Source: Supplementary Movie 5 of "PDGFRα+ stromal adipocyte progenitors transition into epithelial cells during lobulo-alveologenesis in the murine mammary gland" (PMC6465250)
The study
The authors use lineage-tracing mice, transplants, gene expression and culture assays to ask what becomes of PDGFRα-expressing stromal cells in the mammary gland, and how these cells respond to hormones and to PDGF ligands.

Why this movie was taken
It is the treated half of a live co-culture test; a companion movie shows the vehicle control. GFP+ stromal cells (green; cells in which Pdgfrα-Cre has been active, or their descendants) were sorted from PdgfrαCre R26mTmG mammary glands. They were cultured with tdTomato+ epithelial cells (red) sorted from Cre-negative R26mTmG glands, on a thin layer of matrigel. After 4 days of organoid growth, PDGFCC (a PDGFRα ligand, 100 ng/ml) was added and the culture was imaged overnight, about 12 h, with a 20× objective on an inverted Zeiss AxioObserver. Single panel, red and green overlaid. The frame interval is not stated, and no clock or scale bar is visible in the first and last frames.

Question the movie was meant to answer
How do the green stromal cells behave, and where are they relative to the red epithelial organoids over time, when PDGFCC is present?

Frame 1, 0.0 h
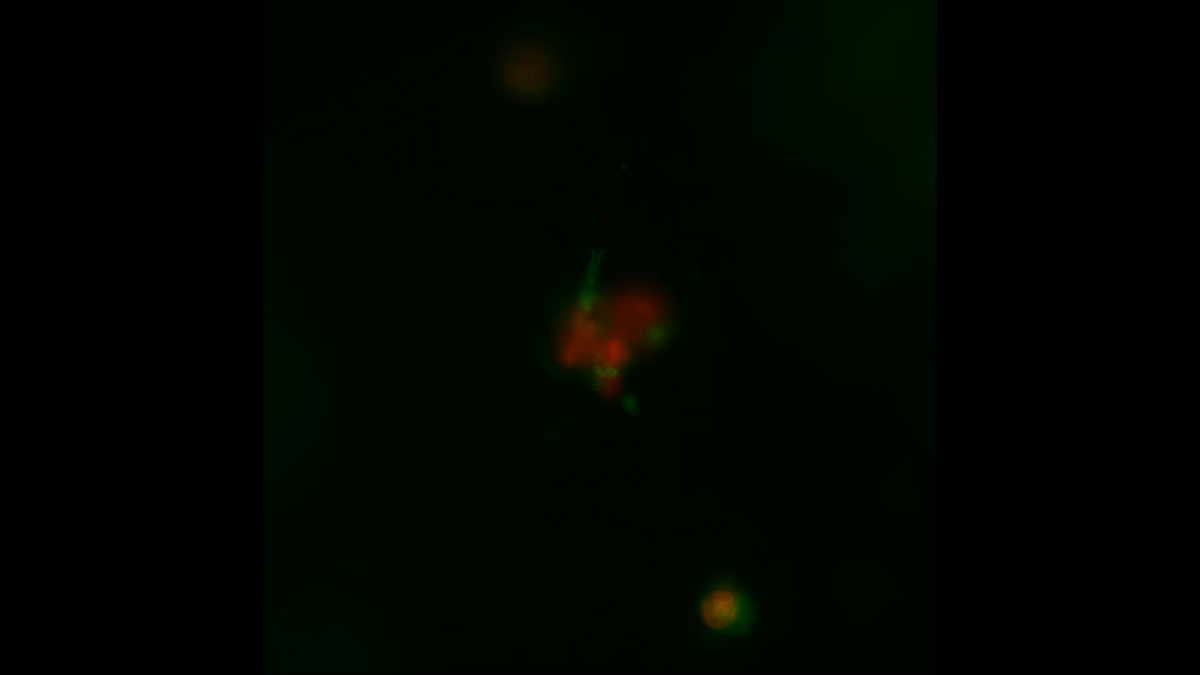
The mammary gland depends on exchange between its epithelium, normally luminal cells surrounded by basal cells, and the stromal fibroblasts and adipocyte progenitors around it. Many of these stromal cells carry PDGFRα, a receptor tyrosine kinase that PDGF-CC activates by phosphorylation (PMC6063412). In other mesenchymal cells this drives actin remodelling, migration and proliferation. The culture rebuilds that pairing on matrigel and asks whether added ligand makes stromal cells leave, spread over or enter the epithelium. GFP is a permanent record of past Pdgfrα-Cre activity, so it marks stromal origin but cannot show whether a cell still expresses the receptor or has changed fate.

After four days, the tdTomato+ epithelial cells have formed a compact, lobed organoid, and a few GFP+ cells already touch it, so contact precedes any visible response to PDGF-CC. One of them is polarised, sending a long process, forked at its tip, out into the matrix; it is probably probing or pulling on the gel. Another forms bright spots across the neck of the lower lobe, already within the epithelial outline. In other mammary co-cultures contractile fibroblasts loop around branch necks (PMC10805323), which may be what this cell is doing. A compact cell sits on the right lobe and one lies just beside the lower lobe. A smaller round epithelial cluster nearby has GFP signal along one side and over its interior. Where the labels overlap, widefield imaging cannot tell a stromal cell lying over the epithelium from one inside it.

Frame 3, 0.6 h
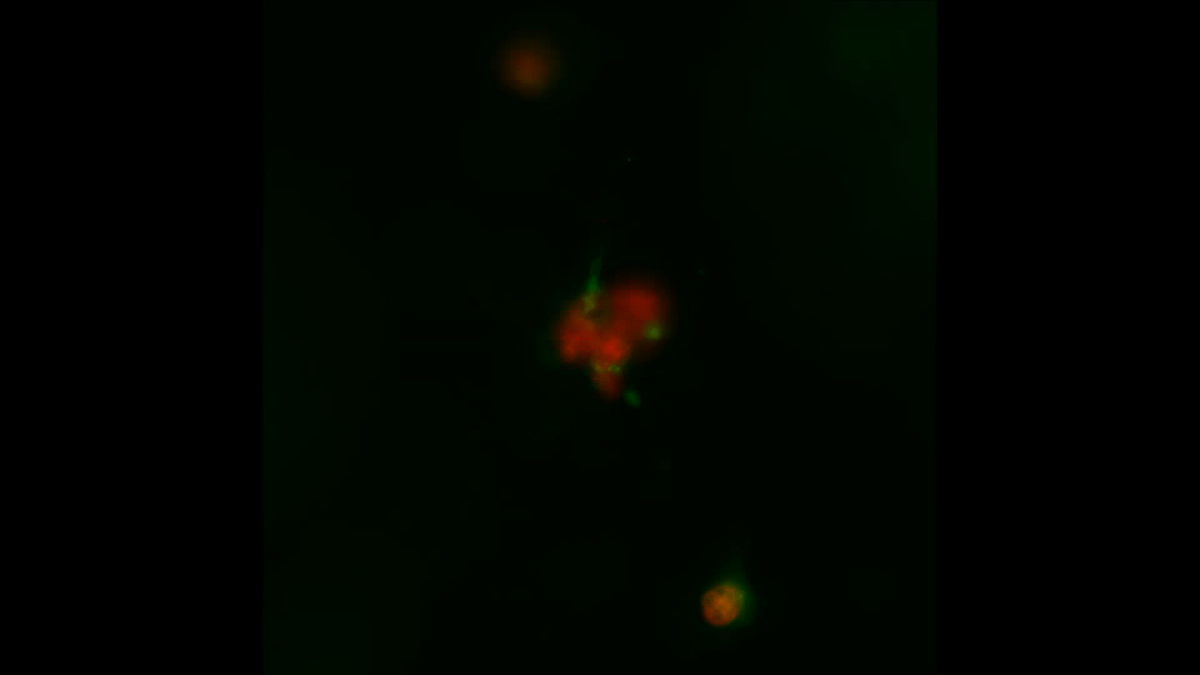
The stromal cells are remodelling their protrusions while staying attached to the epithelium; none has clearly left it or moved in. The polarised cell loses the fork at the end of its process, which becomes a single fading taper, but the process still reaches about as far into the gel as at 0 h. It is therefore losing or merging its tip branches rather than shortening yet. GFP gathers near its base beside the cleft between two epithelial lobes, which would fit cytoplasm beginning to flow back, with Rac-driven protrusion giving way to actomyosin contraction. The whole field sharpens over this half hour, so a focus change could also have hidden a thin branch.

At the smaller cluster, the GFP+ cell shifts around the epithelial edge and extends a faint process into the gel, so it too is motile. The cell on the right lobe looks rounder and brighter, probably because it comes into focus, and the one by the lower lobe holds its place. The epithelium keeps its lobed shape. Half an hour is long enough for PDGFRα signalling to reach actin, but fibroblasts also cycle protrusions without added ligand, so this cannot yet be credited to PDGF-CC.

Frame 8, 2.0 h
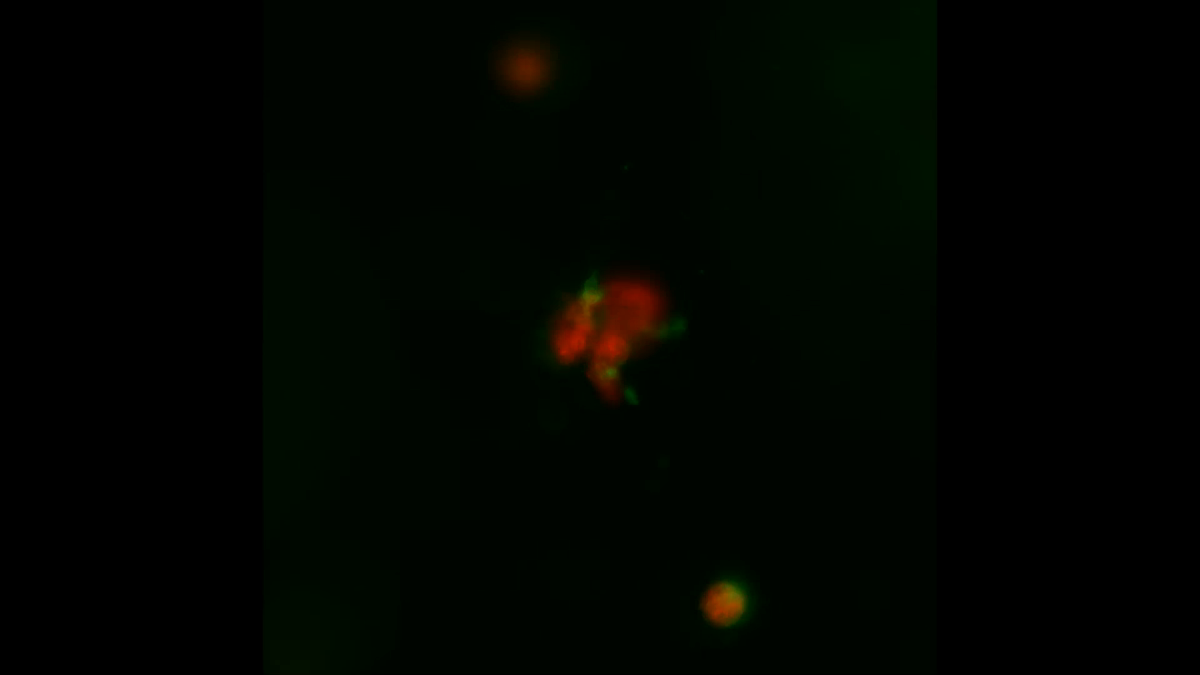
Individual stromal cells are switching between contraction and protrusion, and not in step. The polarised cell steadily pulls in its process until only a short stub is left, and its GFP gathers into a compact body at the mouth of the cleft. This supports the earlier reading of real retraction, with actomyosin drawing the cell back toward the epithelium it still holds. The cell on the right lobe does the reverse: it stays compact until about 1.1 h, then within half an hour reaches past the epithelial margin into the gel, its outer end broadening while a thin tail stays on the lobe. That probably reflects Rac- and Arp2/3-driven protrusion.

At the small cluster, the stromal cell withdraws its faint process and hugs the epithelium. The cleft between the main organoid's left and central lobes opens slightly, perhaps through stromal pulling or epithelial rearrangement. With ligand presumably throughout the medium, such opposite behaviours suggest that local adhesion and cell state set direction, while PDGF-CC may raise motility overall.

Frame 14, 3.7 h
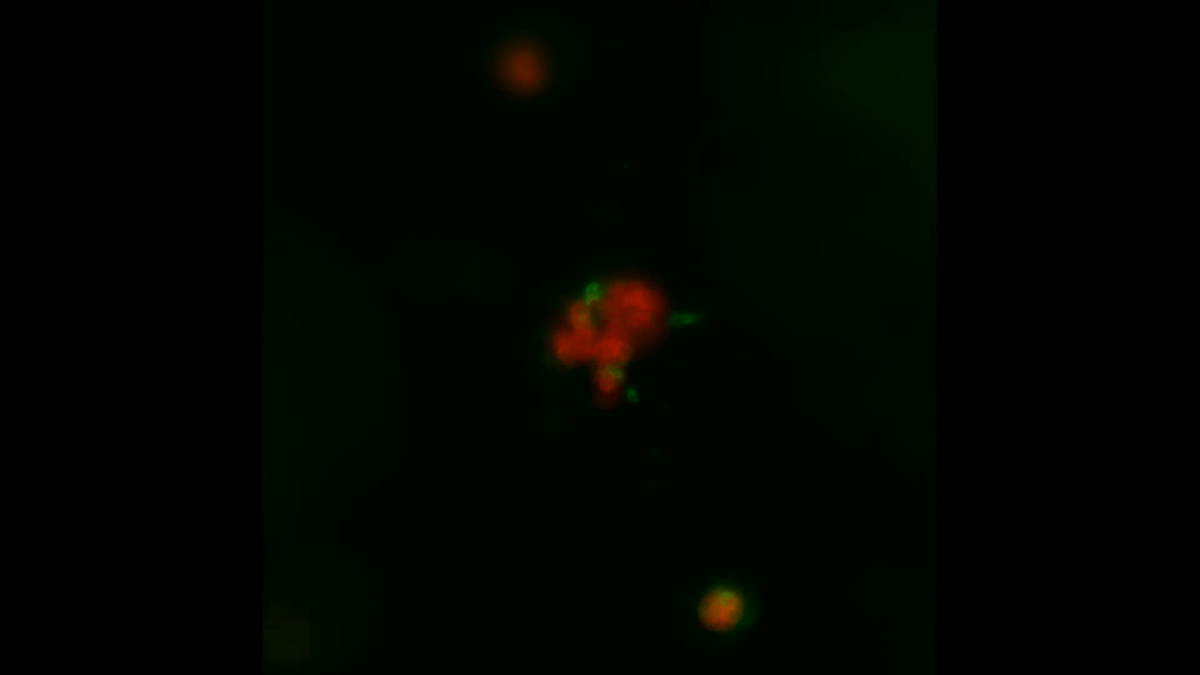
The stromal cell on the right lobe is now crawling out into the matrix, in clear steps. It first frees the thin tail it had kept on the epithelium (by 2.3 h), then, from about 2.9 h, extends a pointed process outward, and by 3.7 h its spindle-shaped body lies almost wholly beyond the margin, at most touching it by its rear. Rear release followed by a new front fits mesenchymal migration, probably with myosin-driven detachment and Rac-driven protrusion.

The cell at the cleft instead loses its last stub and rounds up. Its ring-like GFP outline fits the membrane-targeted reporter, and shows contraction without entry into the epithelium.

The epithelium moves too: the lower lobe swings from a slant to upright without getting shorter, carrying its tip away from the neighbouring stromal cell, which barely moves, while the left and central lobes close together below. The GFP across this lobe's neck, earlier a row of spots, has rounded into a compact patch, so its stromal cell reshapes while the lobe turns; either cell type could be driving the swing. The cleft opening noted earlier was therefore transient, probably epithelial rearrangement. One departing cell cannot establish a PDGF-CC effect without the vehicle control.

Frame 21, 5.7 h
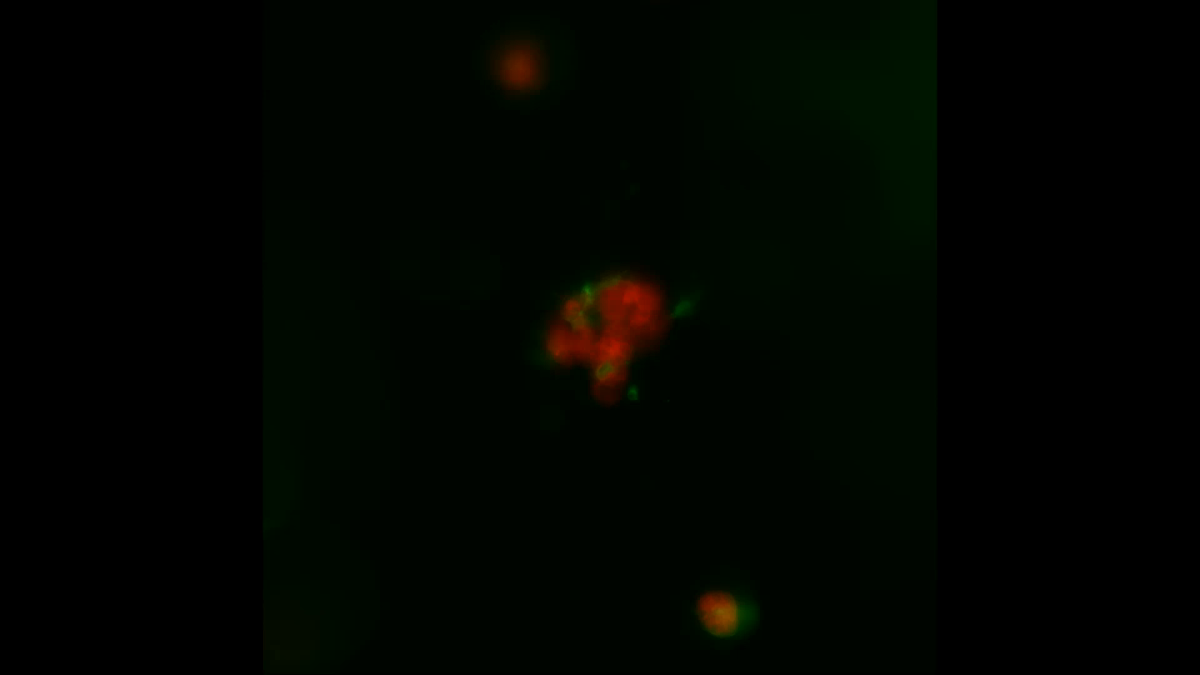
The cleft stromal cell is switching from contraction to spreading along the epithelium. It stays rounded until about 4.3 h, then its compact body shrinks. By 5.1 h a thin GFP+ arc follows the outer edge of the large right lobe, while more GFP overlies the left lobe beside the cleft. The cell probably flattens by forming new integrin adhesions as cortical tension falls, although a second stromal cell coming into focus could contribute to the arc.

The cell that was leaving has stalled: between 4.0 and 4.3 h its outer end pivots, and it then holds that angle with a tapered rear reaching the lobe. The earlier departure is therefore better read as extension from a retained tether.

On the lower lobe, GFP resolves into a ring within the epithelial outline, a stromal cell lying over or possibly between epithelial cells. At the small cluster, GFP shifts from over the epithelium to bulge from one side. Stromal cells thus move both onto and off epithelium, so PDGF-CC imposes no common direction here.

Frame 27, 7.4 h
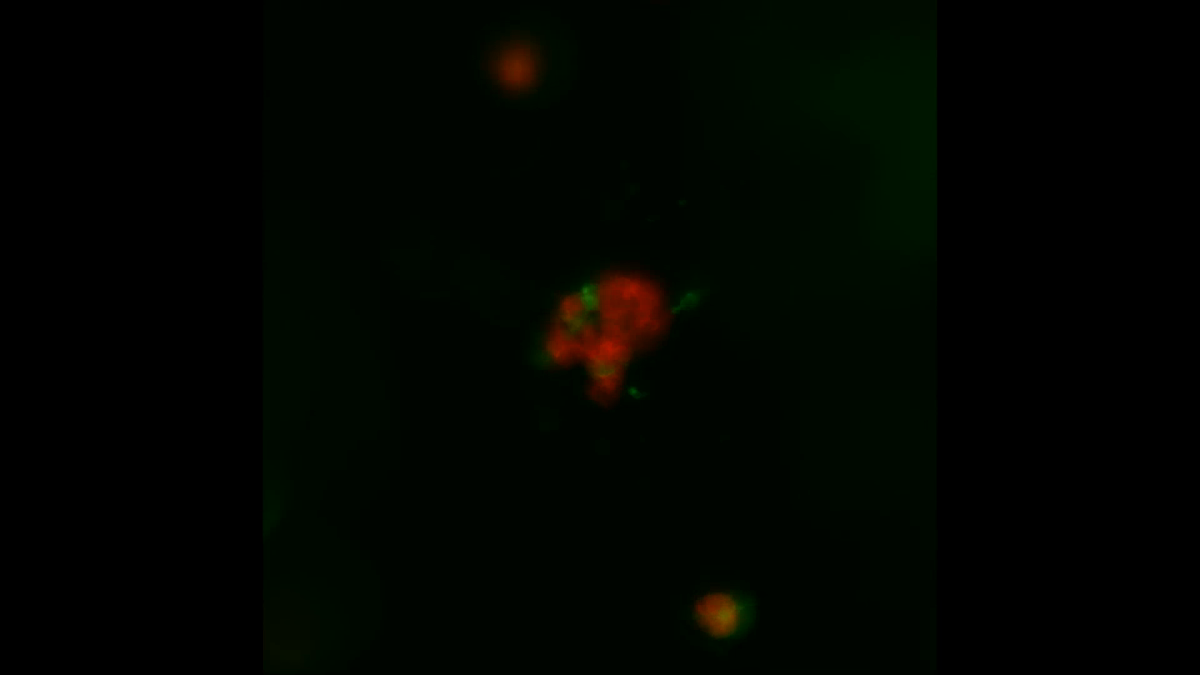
The stromal cell at the cleft gives up its spread and gathers back between the epithelial lobes. Its GFP+ arc over the right lobe shortens steadily toward the cleft from about 6.0 h, is down to roughly half its length by 6.6 h and is gone by 7.1 h, while signal at the cleft thickens; by 7.4 h a compact body fills the cleft mouth. The arc was therefore a transient protrusion of this body. A separate GFP+ patch over the left lobe condenses at 6.3-6.6 h and then loosens without joining it, so a second stromal cell probably lies there. Lodging in the cleft is not proof of entry into the epithelium.

The tethered cell on the right lobe runs a similar cycle: it stretches a long, faint process into the gel from about 6.0 to 6.9 h, then shortens it and gathers into a teardrop on a thin rear tail. Its front probably failed to hold the matrix, or its tether resisted.

The compact cell by the lower lobe has been shrinking slowly while staying in place, and extends a short process away from the lobe only at 7.4 h, as that lobe narrows and its GFP ring blurs into a band, possibly from a shift in depth. Motility continues without net dispersal.

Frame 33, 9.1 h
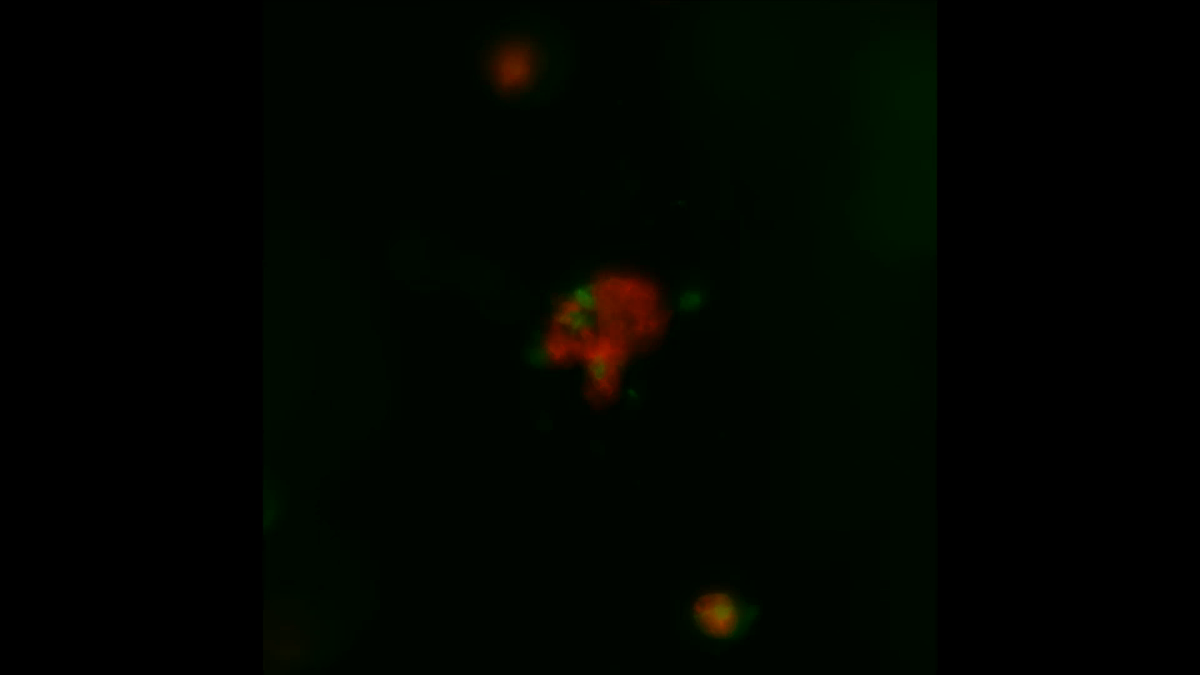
The stromal cell outside the right lobe appears to lose its tether, yet it does not migrate away. It stretches into a spindle at about 7.7 h and its tail dims at 8.0 h, but a tail reaches back toward the lobe again at 8.6 h and is shorter at 8.9 h. Only at 9.1 h is the cell almost round, with a gap of about two-thirds of its own width behind it. Rear adhesions probably released and cortical contraction followed without a stable front, which weakens the idea that the tether alone held it back. Rounding before mitosis or cell injury is also possible, and a thin tail could be out of focus.

The cleft cell keeps its place but briefly sends a thin process back along the right lobe at 8.6-8.9 h, so its lodging is not a loss of motility. The second GFP+ body, over the left lobe, enlarges, and on the lower lobe GFP condenses from a band into a compact patch. At both sites tdTomato is about a quarter weaker than in the epithelium around them. That fits stromal cells occupying gaps between epithelial cells better than cells lying over intact epithelium, though widefield cannot prove it.

The cell beside the lower lobe withdraws its new process and shrinks to less than half its size at 7.4 h. At the small cluster, the stromal cell draws its outward bulge into a point. The epithelium hardly changes shape, so stromal motility continues here without remodelling it.

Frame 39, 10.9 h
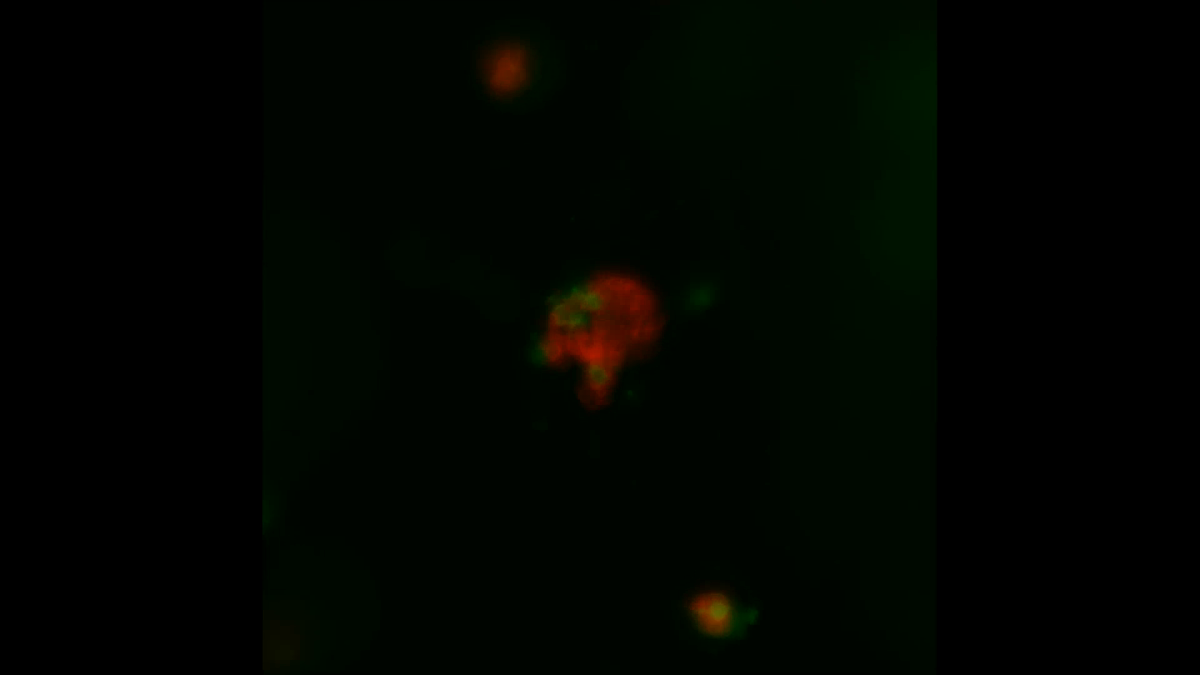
The stromal cell outside the right lobe is now separating from the epithelium, after a pause. It first draws slightly back toward the lobe and stays compact until about 10.0 h, elongates outward from 10.3 h, and by 10.9 h the gap behind it exceeds its own width. With its tether apparently gone, a new front can probably carry the body forward, although its dimming suggests it is also flattening or leaving focus. Elongating again without visible division argues against mitotic rounding at 9.1 h, and its movement makes lethal injury less likely.

The GFP+ cells at the cleft and over the left lobe, so far two separate bodies, loosen from about 10.3 h and meet in a cluster of ring-like outlines that reaches the left lobe's outer margin. With a membrane reporter each ring is probably one cell, so at least two stromal cells now share this site, largely inside the organoid's outline and in a region poor in tdTomato.

On the lower lobe the GFP patch again resolves into a ring, from about 10.0 h, and it coincides with a round dark hole in the tdTomato. This stromal cell is probably wedged between epithelial cells rather than simply lying over them. At the small cluster a GFP spot rounds up within the outline too, but tdTomato is not weaker there, so it may lie above or below the epithelium. The cell beside the lower lobe has dwindled to a speck. PDGF-CC's contribution still needs the vehicle control.

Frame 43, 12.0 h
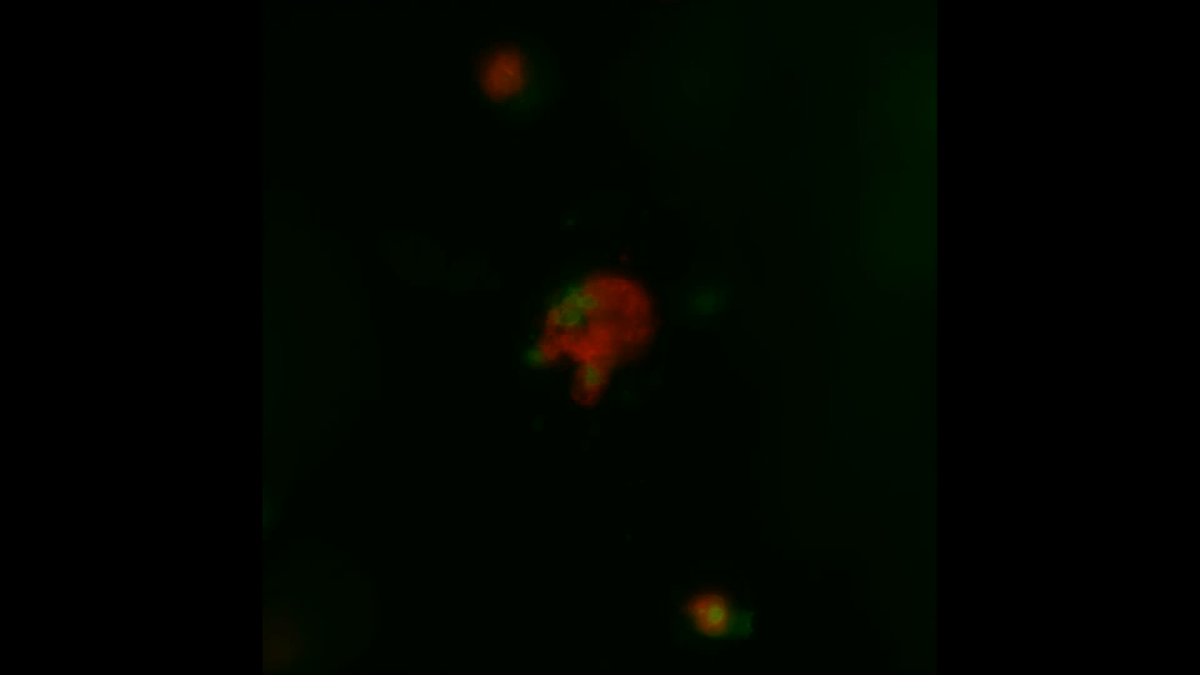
The stromal cells end the night still remodelling, mostly in contact with epithelium. The left lobe now draws into a narrower point capped by a brightening GFP+ patch, possibly because the stromal cell pulls on it, although the epithelium could be extending by itself. A blurred GFP glow has been beside this tip for hours, so part of the brightening may be the cell coming into focus. The cells at the cleft and on the left lobe gather into one compact group inside the organoid's outline, after a thin process again reaches along the right lobe at 11.4-11.7 h; the cap stays separate from them.

The detached cell dims and blurs as its gap widens to about two cell widths, but more than half of that last widening comes from the organoid shifting away, so it migrates little. The lower lobe shifts with the rest of the organoid, keeping its angle and its GFP patch, where tdTomato remains weaker; that supports firm attachment and possibly insertion, without proving it. The cell beside it is no longer distinguishable from a faint glow. At the small cluster, the stromal protrusion becomes blunt and stays attached.

Over 12 h, PDGF-CC-treated cells move repeatedly without a shared direction, yet more of the GFP on the organoid ends within its outline than began there. In the companion vehicle movie, GFP stays mainly as flattened caps along a round organoid's rim; with one organoid each, of different shape, that contrast is suggestive only.

